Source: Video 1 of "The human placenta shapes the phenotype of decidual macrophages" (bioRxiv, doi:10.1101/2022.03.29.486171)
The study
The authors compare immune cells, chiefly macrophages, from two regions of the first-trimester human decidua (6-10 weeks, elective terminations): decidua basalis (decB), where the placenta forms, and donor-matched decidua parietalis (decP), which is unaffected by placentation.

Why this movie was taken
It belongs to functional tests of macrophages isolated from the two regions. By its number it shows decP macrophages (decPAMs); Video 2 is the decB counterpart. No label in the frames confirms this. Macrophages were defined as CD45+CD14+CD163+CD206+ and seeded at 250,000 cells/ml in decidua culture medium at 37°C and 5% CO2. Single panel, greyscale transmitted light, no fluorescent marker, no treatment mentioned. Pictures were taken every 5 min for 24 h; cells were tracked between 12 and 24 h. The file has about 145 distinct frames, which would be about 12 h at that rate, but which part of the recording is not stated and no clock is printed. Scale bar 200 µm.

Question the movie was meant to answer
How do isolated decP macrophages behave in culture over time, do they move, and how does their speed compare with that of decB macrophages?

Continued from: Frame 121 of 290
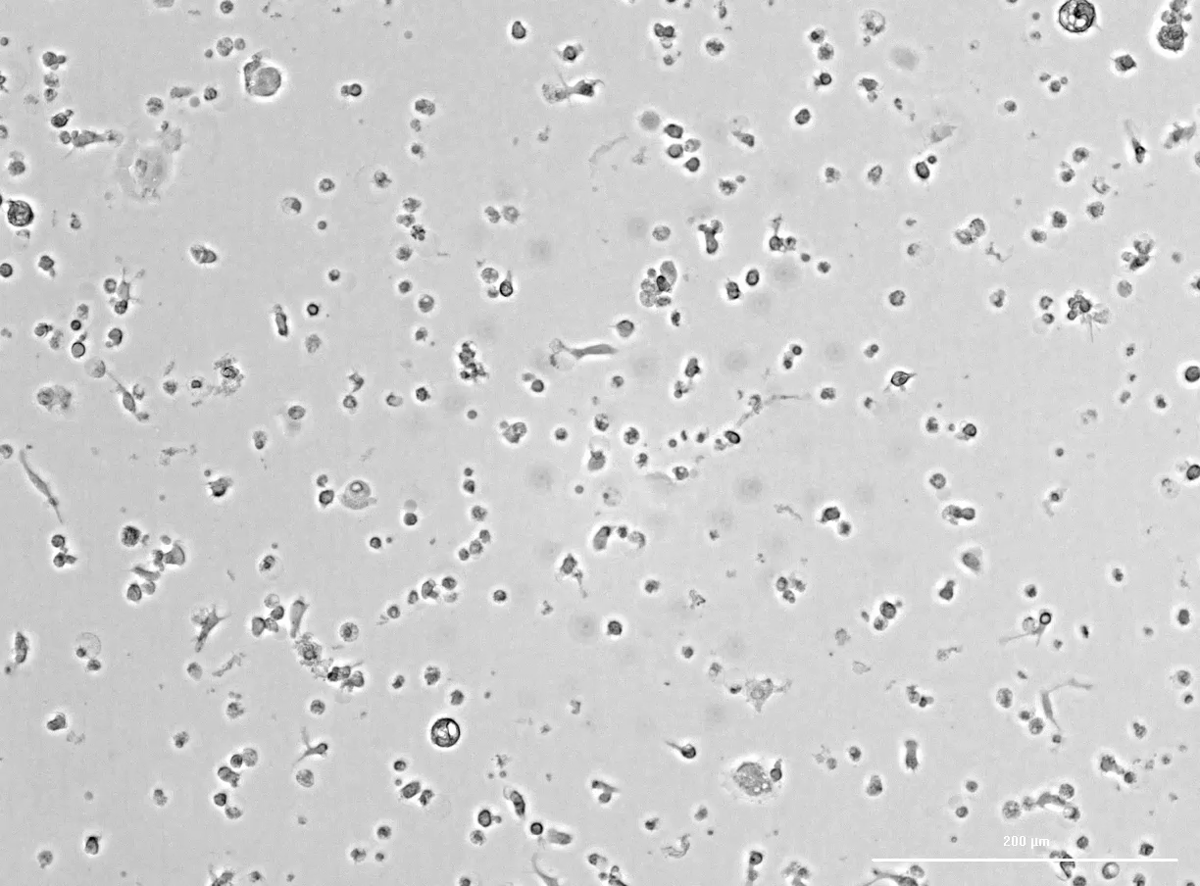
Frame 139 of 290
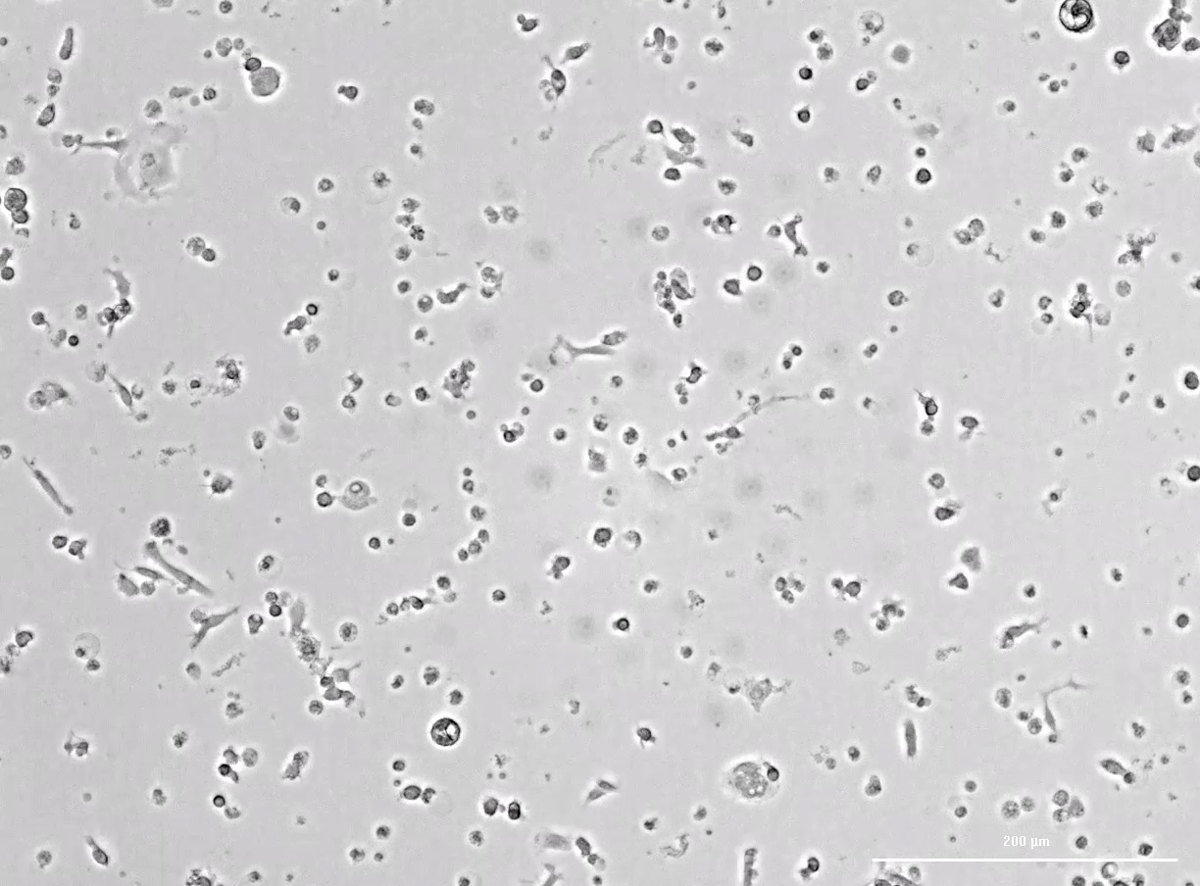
The macrophages are still alternating bursts with pauses, and a run can simply undo the one before it. The small spiky cell right of centre, paused after its earlier run, goes back about 35 µm within 5 min at the stated interval, to the round cells it had left. It then spends the rest of the roughly 45 min against one small round neighbour, still throwing out protrusions. Its isolated start makes this track more secure than the previous burst. Returning to a partner it had only just left suggests that contact helps to stop it. Grip on the neighbour or an attempt to engulf it could hold it there, but uptake is not resolved.

A compact cell reaches the tip of the central spindle, flattens briefly into a pale, thin sheet, then gathers up again without leaving. Actin-driven spreading followed by myosin contraction would fit.

In the left-hand cluster, one macrophage draws out to about 55 µm early and stays long, adding to the cells with lasting polarity. The rosette remains stalled, though its members keep rearranging.

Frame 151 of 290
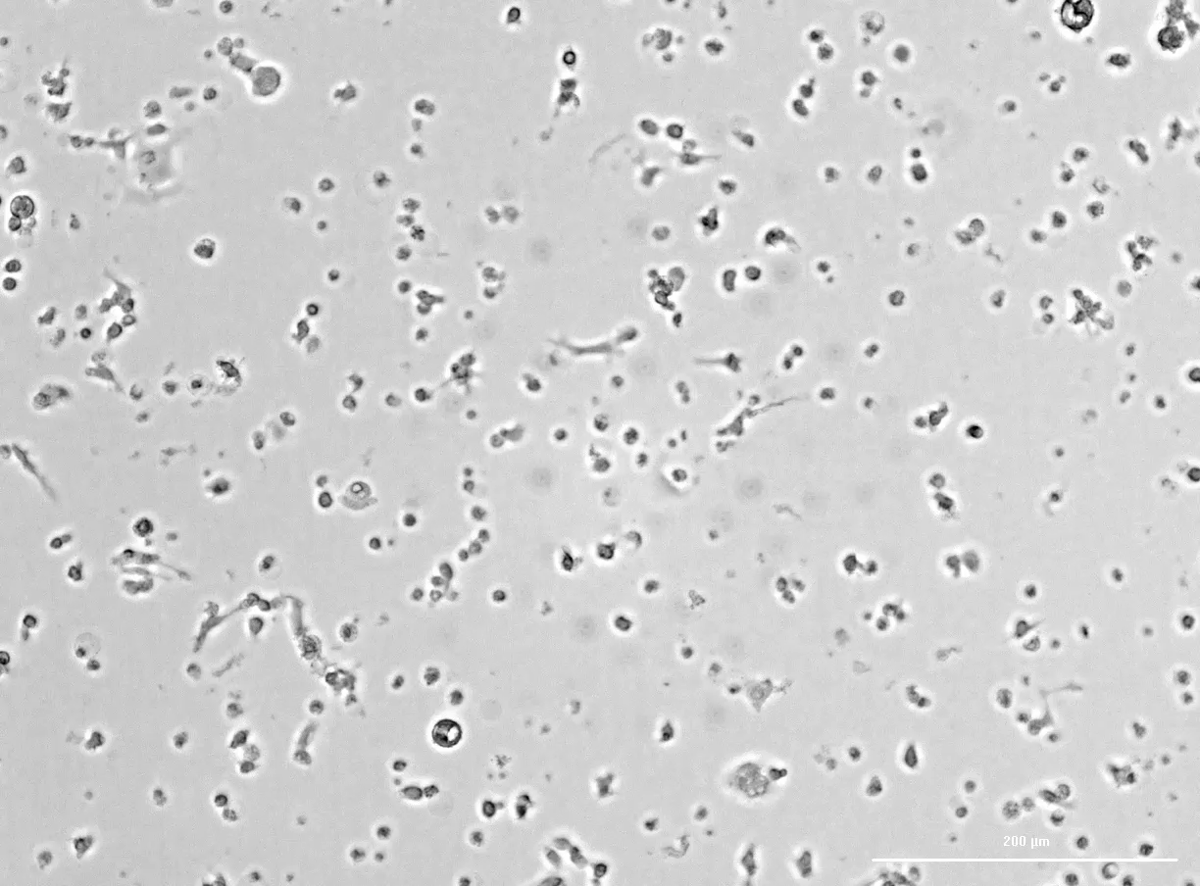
The macrophages keep renewing contacts and polarity without sustained migration. Right of centre, the paused runner stays with its small round neighbour throughout the roughly 30 min (at the stated interval), at one point drawn out with it into a dumbbell about 35 µm long before bunching up again. They pull apart but do not let go, which favours adhesion over engulfment.

Nearer the central spindle, the small macrophage that has so often extended and collapsed in place now moves off from the round cells beside it. It ends about 25–30 µm from its start and trails a process about 20 µm long, which suggests that its front advanced before the rear released its grip.

In the left-hand cluster, the macrophage drawn out to about 55 µm contracts early, so my inclusion of it among cells with lasting polarity was premature. Just below, elongated cells and smaller neighbours join late into an arch of contacts, while one cell appears to leave the cluster's lower end and elongate. The central spindle stays long, and the rosette remains stalled but keeps rearranging, so shape activity still exceeds travel.

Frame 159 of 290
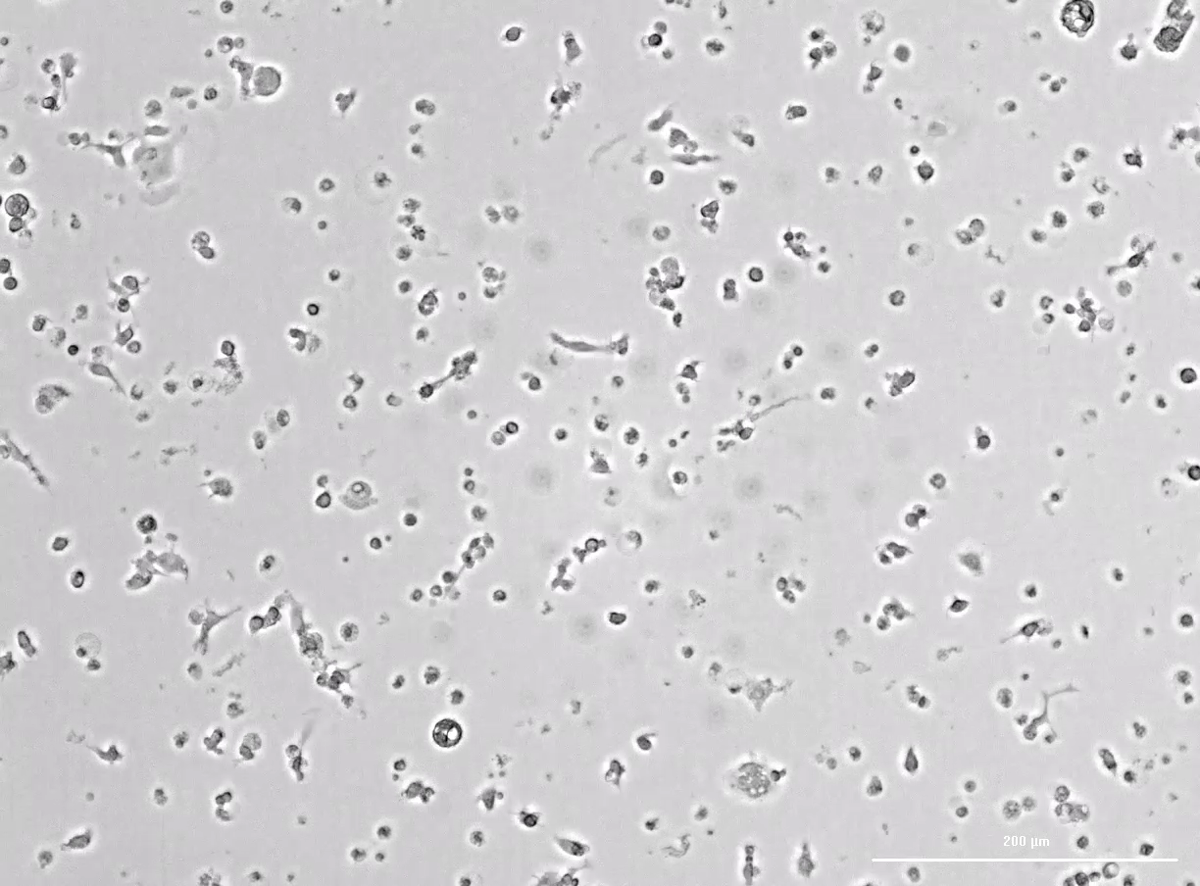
The macrophages keep shuttling between contacts, and this interval shows both that direction reverses easily and that partners get carried along. Over roughly 20 min at the stated interval, the small macrophage near the central spindle shortens, spreads, then shifts about 25–30 µm back toward its former round neighbours. Its process was therefore not simply a trailing tail, as I suggested last time: it may have been a tether, or the retreating end may have taken over as the front.

Farther right, the paused runner and its round neighbour stretch into a dumbbell and then bunch up about 30 µm away, together. The contact that stopped the runner is thus strong enough to tow the neighbour. Beside them, a dark round cell becomes spiky, spreads into a pale fan, then compacts again only about 10 µm away, so some round cells are resting rather than inert or dead. Below, a pair separates; one cell flattens while its partner moves off roughly 25 µm.

In the lower left, the arch opens as its outer spindle becomes a branched, separate cell. The central spindle remains elongated, and the rosette stays stalled.

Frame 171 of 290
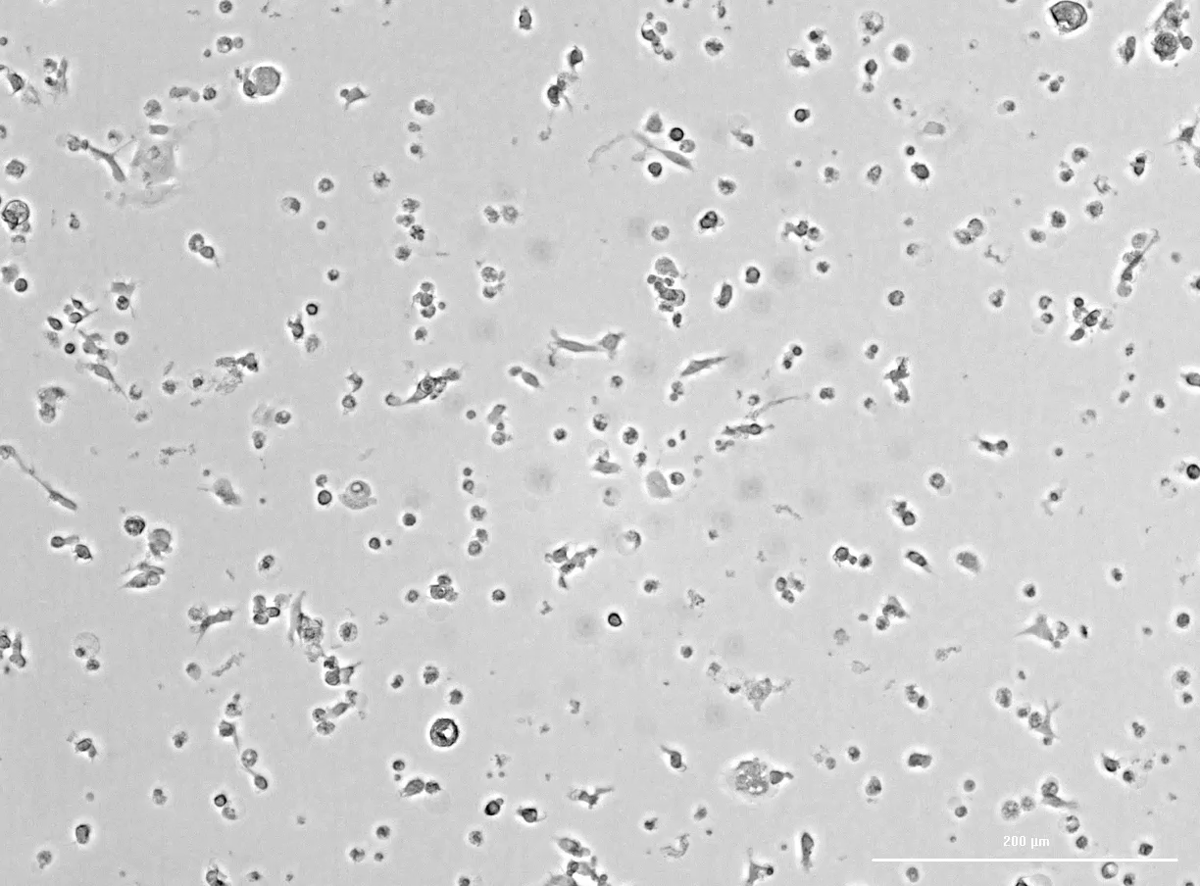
The macrophages are still cycling through contact and release, but one long-polarised cell now begins to advance. Over roughly 30 min at the stated interval, the left-edge spindle pushes its lower end forward by about 20 µm. Its bulk gathers there, leaving a thin tail, and the cell spans nearly 60 µm. This fits a stable front outrunning a rear that still grips the dish.

Contacts tighten elsewhere. Left of centre, a loose chain of mostly round cells partly gathers into a compact rosette, so clustering is active rather than left over from seeding. Just above, a stretched group bunches up midway and then draws out again, probably as pulling and adhesion trade dominance. Farther left, two round cells turn irregular and come together, further evidence that roundness need not mean death.

Below the lower-left cluster, a pale, tapered macrophage with two round cells stuck to it moves about 25–30 µm up toward the cluster, falls back, then moves up again. The round cells go with it each time, so they look like passengers, and the repeated reversal brings little net gain. The small macrophage near the central spindle re-elongates beside its neighbours, while the original rosette stays stalled.

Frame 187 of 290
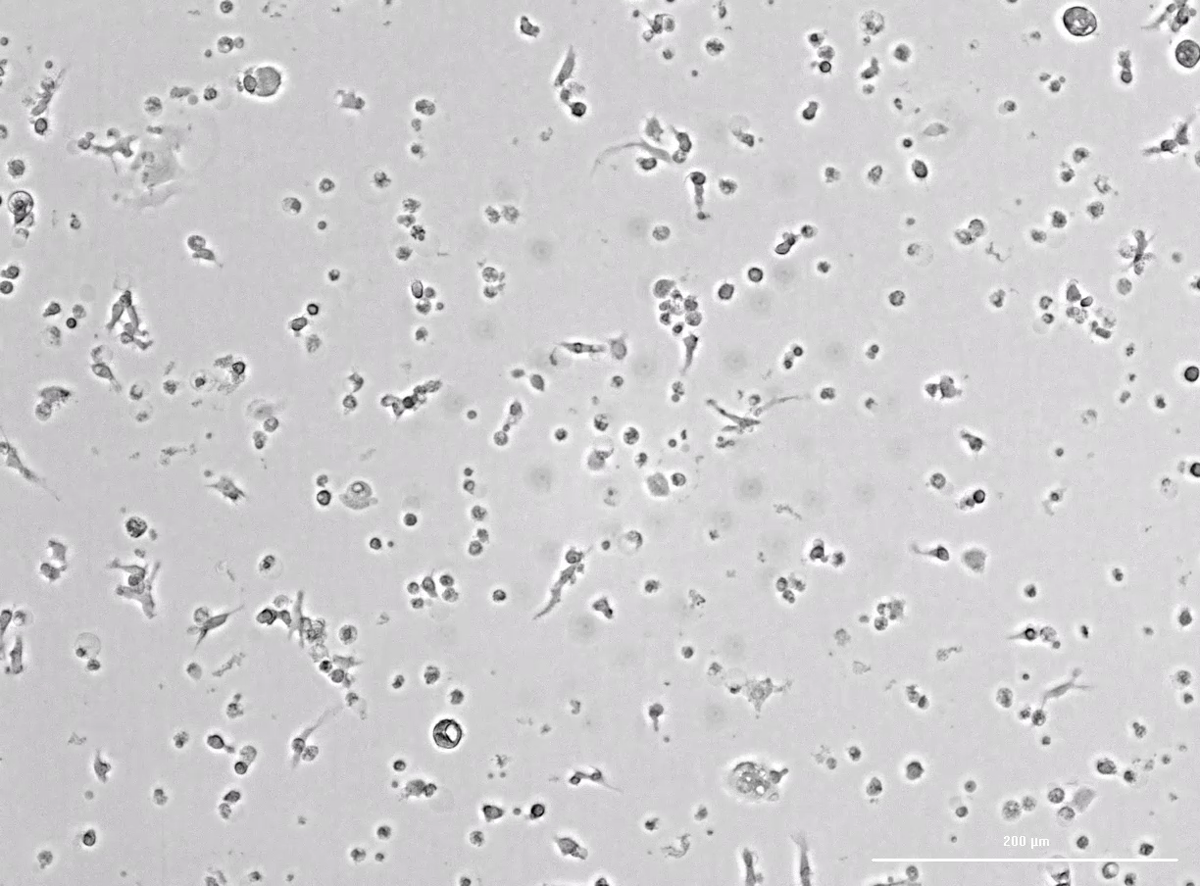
The macrophages keep switching front and rear, and even the long-polarised left-edge spindle now reverses. Over roughly 40 min at the stated interval, its bulk shifts back toward its upper end, leaving a thin extension below, where the bulk had gathered. My earlier reading of a stable front beginning to advance was therefore premature.

Below the lower-left cluster, the tapered macrophage and its two round passengers move down, return and move down again, ending with a process stretched back toward the cluster. Swings of about 20–25 min now repeat along the same line, more like a rhythm than a random search. In the lower centre, a spiky macrophage draws out a long process, branches to span about 55–60 µm, becomes a tailed spindle and shortens near its starting place, probably as competing actin-rich fronts form before one end retracts.

Contacts are equally reversible. The recently compacted rosette left of centre opens into separate cells, while in the left-hand group a cell stretches twice to about 40 µm and then gathers against its spiky neighbour. Farther left, the two formerly round cells spread and sprout processes, direct evidence that some weakly attached cells convert to adherent, polarised ones.

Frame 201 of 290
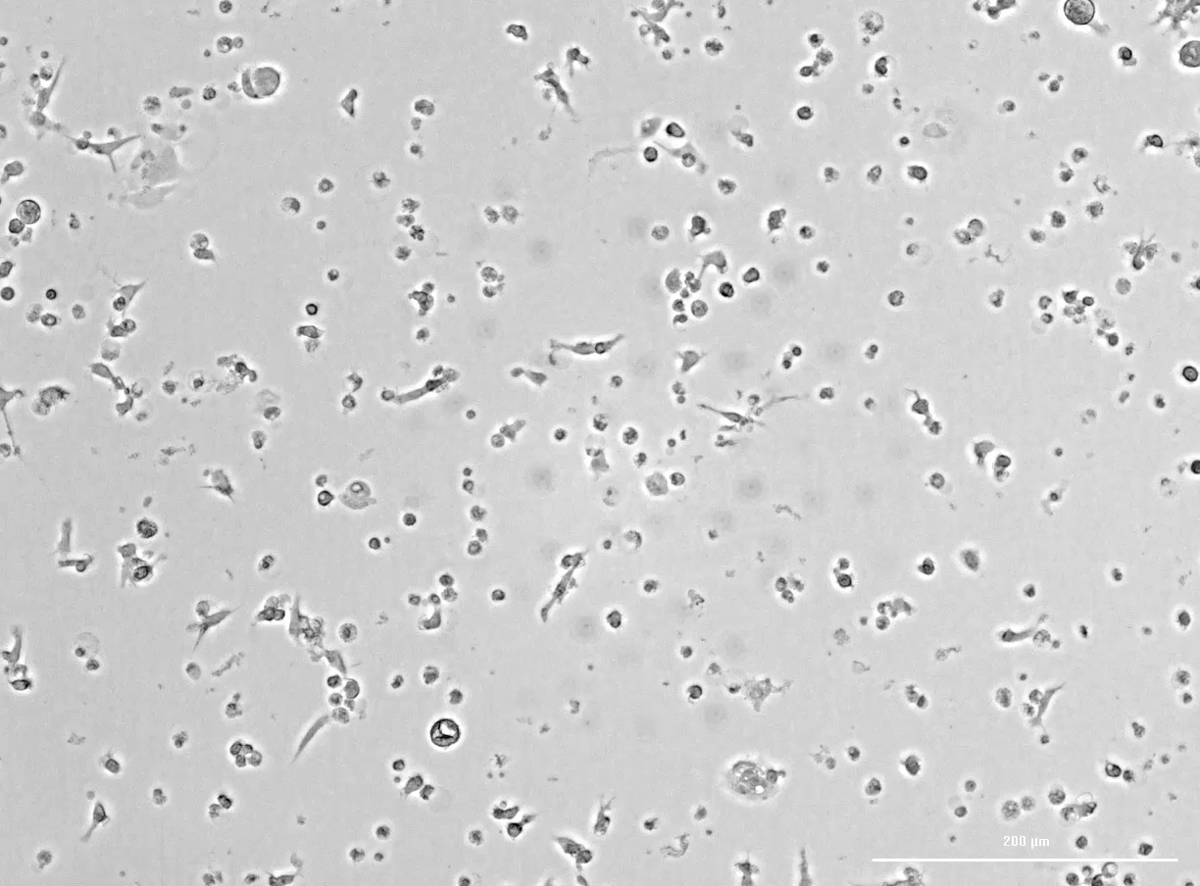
The macrophages still reverse often, but the left-edge spindle shows that a reversal can become a fast run. Over roughly 35 min at the stated interval, its bulk first shifts into its lower end. Later, what is probably the same cell carries its bulk about 45 µm back upward in about 15 min, near 3–4 µm/min, and spreads at the field edge with a thin tail below. The losing front has probably become the rear, still held by adhesions.

At the lower-left cluster, the tapered macrophage brings its two round passengers up by about 35–40 µm and leaves them among the cluster's cells. It then stretches down and away without them. Adhesion can therefore be broken at one end while the cell's back-and-forth movement continues.

The long-stalled rosette loosens as a spread cell appears at its upper margin, and the tapered cell below it shortens into a flat triangle. The central spindle stretches to about 50 µm with the compact cell now apparently against its body; overlap and fusion cannot be distinguished here.

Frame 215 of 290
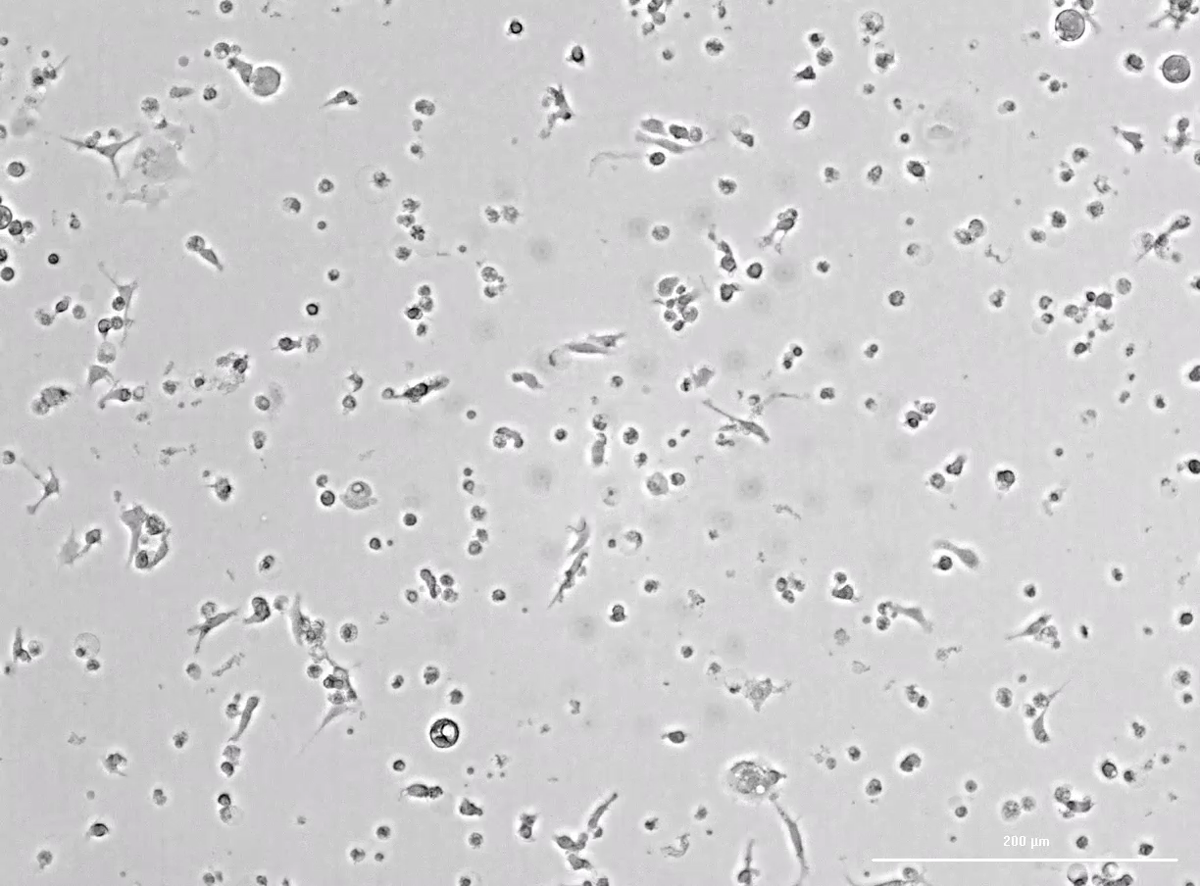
The macrophages are still making fast excursions that they often undo. The left-edge spindle reverses once more. Over roughly 35 min at the stated interval, what is probably the same cell leaves the edge along the direction of its former tail, flattens into a pale sheet, then becomes branched about 60 µm from where it had spread. Most of that travel takes only 10–15 min, so the earlier upward run did not fix its polarity. At the lower-left cluster, the tapered macrophage also goes out by about 40 µm and comes back within the interval.

Nearby, a compact cell moves about 30 µm from the left-hand group early on, trailing a thin strand to its flattened neighbour, then returns over the next 10–15 min. A tether under tension could pull it back, though active reversal is equally possible.

Below, a flattened macrophage curves around two round cells, and at the lower edge a spindle 50–60 µm long reaches toward a swollen, granular body that already has a dark cell on its flank. Both fit scavenger-like probing or adhesion; neither shows uptake. The central spindle and its former compact companion now lie side by side as two separate elongated cells, which argues for overlap earlier, not fusion.

